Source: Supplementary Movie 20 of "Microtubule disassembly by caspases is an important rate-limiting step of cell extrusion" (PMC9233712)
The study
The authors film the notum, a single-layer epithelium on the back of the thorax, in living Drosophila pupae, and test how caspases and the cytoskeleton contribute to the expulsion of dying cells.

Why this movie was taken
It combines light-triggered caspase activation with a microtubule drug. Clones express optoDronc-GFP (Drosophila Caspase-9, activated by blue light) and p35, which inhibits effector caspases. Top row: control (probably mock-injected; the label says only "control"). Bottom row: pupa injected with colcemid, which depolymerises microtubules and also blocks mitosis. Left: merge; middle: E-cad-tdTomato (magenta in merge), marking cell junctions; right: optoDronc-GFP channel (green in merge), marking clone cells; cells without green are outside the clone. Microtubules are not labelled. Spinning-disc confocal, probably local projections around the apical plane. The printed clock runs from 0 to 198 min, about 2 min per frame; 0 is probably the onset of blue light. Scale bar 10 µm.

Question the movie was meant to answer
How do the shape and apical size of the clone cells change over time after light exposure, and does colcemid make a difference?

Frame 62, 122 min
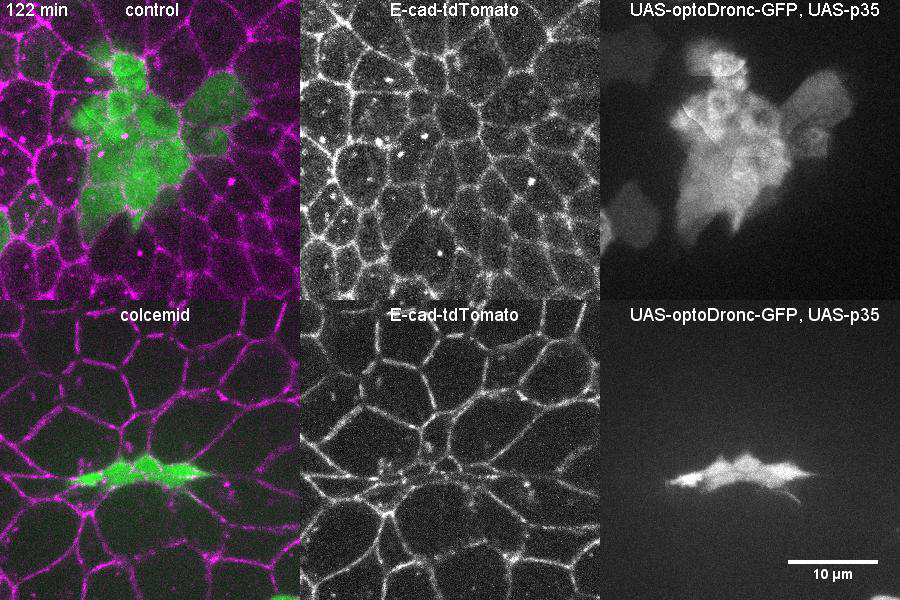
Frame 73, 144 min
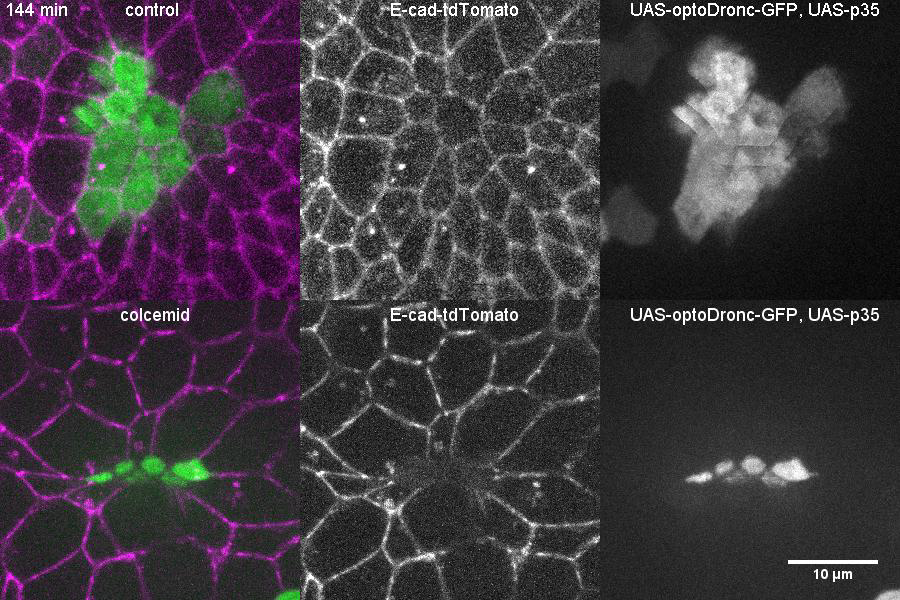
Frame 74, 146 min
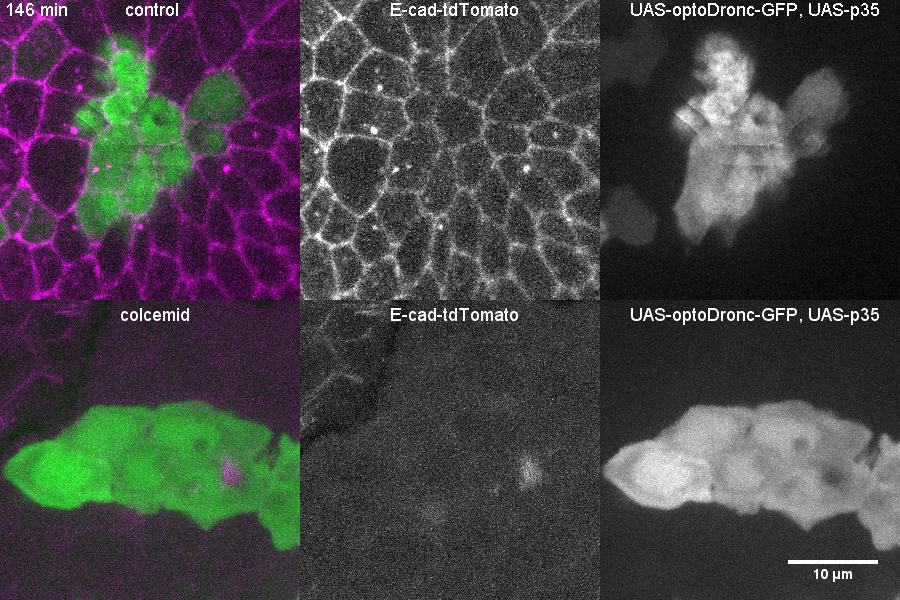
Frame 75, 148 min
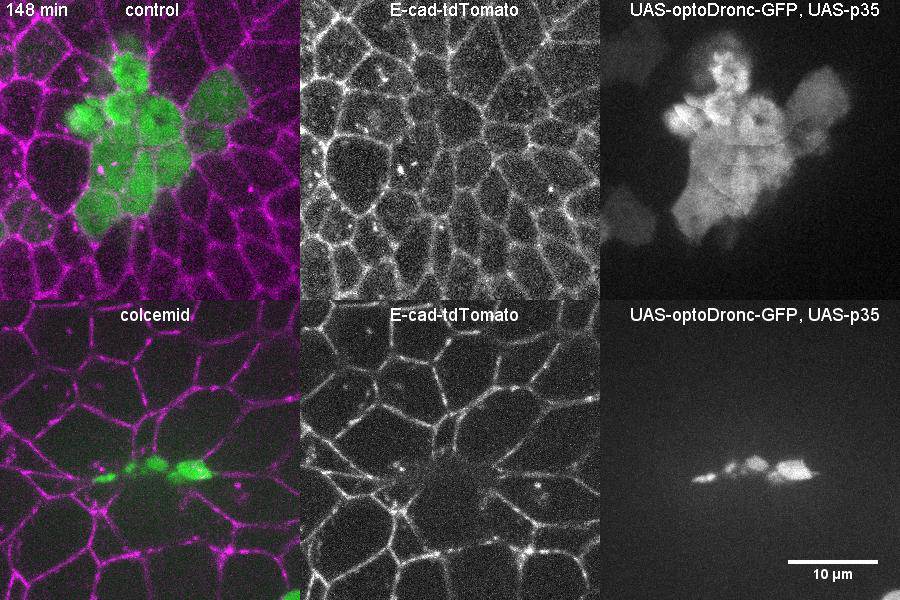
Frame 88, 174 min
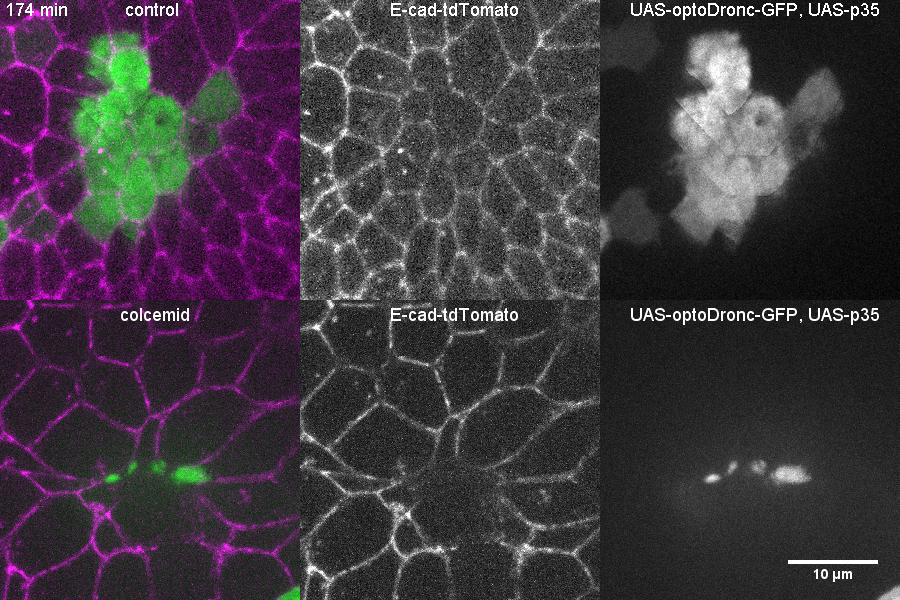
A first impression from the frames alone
Apices collapse to tips while large, intact-looking cell bodies remain below. Seen: before and after 146 min the clone consists of separate GFP tips; in the deeper view at 146 min it is a broad continuous patch, wider than the starting apical strip, with rounded brighter and darker areas inside. Inference: this is probably the same clone seen below the junctions, so apical constriction and delamination can be separated from fragmentation when p35 blocks effector caspases. The cells would be bottle-shaped and might stay alive for long periods. Sideways drift to another clone is not excluded, because the patch in the lower field corner is missing in that frame.

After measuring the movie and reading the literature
Shrinking cell tops still sit on wide bodies
One mis-projected frame of one clone probably lets us see below the surface, where fly cells whose tops have shrunk to small dots still form a broad continuous mass, much as the authors already show for ordinary extruding clones.

Missing tests first: no z-stack, side view, second deep frame or deep view at time zero is available, and no marker of survival or caspase activity. The finding rests on 1 clone in 1 frame of 100.

What is seen is real. The colcemid clone's GFP falls from 120 µm² to 25 µm² at frame 73 and 20 µm² at frame 75, while frame 74 alone shows a continuous patch, 289 µm² in its main part plus 42 µm² beyond a cleft that may be another clone. Separate tips are clear at frames 70-78; at frame 66 their number depends on threshold.

Sideways drift is unlikely. Junctions left in the upper corner of frame 74 match both neighbouring frames within two to six pixels (r about 0.55, rotated nulls at most 0.31). Split into tiles, 2 of 3 agree within three pixels and 1 does not. The brightest cell is at the left end at both depths. The tips lie inside the patch, but 8-11% of random placements do too, so this adds little. E-cadherin guides the adaptive projection, and such projection can be misled by structures outside the layer. A projection slip into the bodies of the same clone is the best reading, by inference.

The anatomy is already in the source paper. Supplementary Figure 4f,g shows an optoDronc clone without p35 whose apical outline narrows while a continuous basal outline remains at 20 min, and the basal outline is broad from time zero. Supplementary Figure 2d,e and Movie 6 show the bottle shape with constant volume. So the wide bodies may be resting anatomy, and a bottle shape needs neither p35 nor colcemid. Figures 4e-g and 6k,l treat p35 clones apically; Supplementary Figure 5f shows them rounded at 3 h.

The claim that p35 separates constriction from fragmentation is only partly supported. The bodies look unfragmented in this clone, and Movie 14 shows one blebbed clone without p35 at 49 min and one with p35 that is not, but at another plane. My shape measure did not help, and by circularity frame 74 resembles the clone without p35. Haze did not show persistence, and a late blob fell mostly outside the patch. The missing lower-right GFP patch is unexplained.

What is left as new is one unquantified clone under p35 plus colcemid at 146 min. It is a useful warning that loss of apical area in this movie is not loss of the cell, and otherwise an expected case.

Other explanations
1. Sideways drift to another clone: ~8%. For: corner GFP patch missing, one sub-tile mismatched. Against: whole-corner and 2 of 3 sub-tile registrations, bright end on the same side.
2. Other GFP-positive cells under the clone (clone cells delaminated earlier, or non-epithelial cells): ~10% for the main part, more for the piece beyond the cleft. For: nothing marks epithelial identity at depth. Against: position and brightness order.
3. Bodies were already this wide before constriction (resting anatomy): ~60%, compatible with the main explanation but removing the 'collapse leaves bodies behind' dynamics. For: in Supp Fig. 4g the basal footprint is already broad at time 0; authors note 'very convoluted morphology on the basal sides'. Against: Supp Fig. 2d reports basal volume increase during extrusion.
4. Apical GFP loss caused mainly by the projection plane rising above the clone: ~10%. For: E-cad near the clone is blurred from frame 70. Against: junction outlines shrink with the GFP before that, and Fig. 6k,l reports constriction.
5. p35 not needed for lack of fragmentation this early: open. For: the optoDronc clone without p35 is still continuous basally at 20 min. Against: optoDronc without p35 is blebbed at 49 min in Movie 14, with p35 not, but in the apical plane and in 1 clone each.

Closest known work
PMC9233712 (source; passages and figures opened) is nearest. Same: optoDronc clones in the notum, apices narrow while bodies remain (Supp Fig. 4f,g; Supp Fig. 2d,e; Movie 6). Differs: no p35, no colcemid, 20-30 min. Left as new: one clone in p35 + colcemid at 146 min.
PMC7132776 (passages opened): abdominal larval cells undergo apical constriction, 'which eventually leads to delamination and apoptosis'. Differs: other tissue, no p35.
PMC3164697 (abstract only): cells kept alive by caspase inhibition ('undead'). Differs: no extrusion geometry.
PMC8254216 (passages opened): LocalZProjector; off-layer structures can compromise the reference surface. Method paper.

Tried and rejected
Tip containment in the patch as proof of identity: 8-11% of random placements do as well at frames 60-75, 25% at frame 1.
Counting bodies to match tips: 4 tips and 4 bright bodies at coarse smoothing, but the number changes with scale and threshold.
Out-of-focus haze as evidence of persisting bodies: equal inside and outside the patch (51.4 against 53.5 at frame 73), uninformative.
Late transient blobs as glimpses of bodies: upper streaks (frames 95, 96, 100) inside the patch, but the larger left blob only 0-31% inside; the patch fills 41% of the field.
Contour roughness as a fragmentation test: frame 74 solidity 0.84, circularity 0.33; Movie 14 without p35 0.65-0.79 and 0.25-0.39, already low at its first frame; Movie 14 with p35 0.86-0.94 and 0.47-0.67. On circularity frame 74 resembles the clone without p35, against my reading, but shape at baseline confounds it.
Further projection slips: none in the control row.

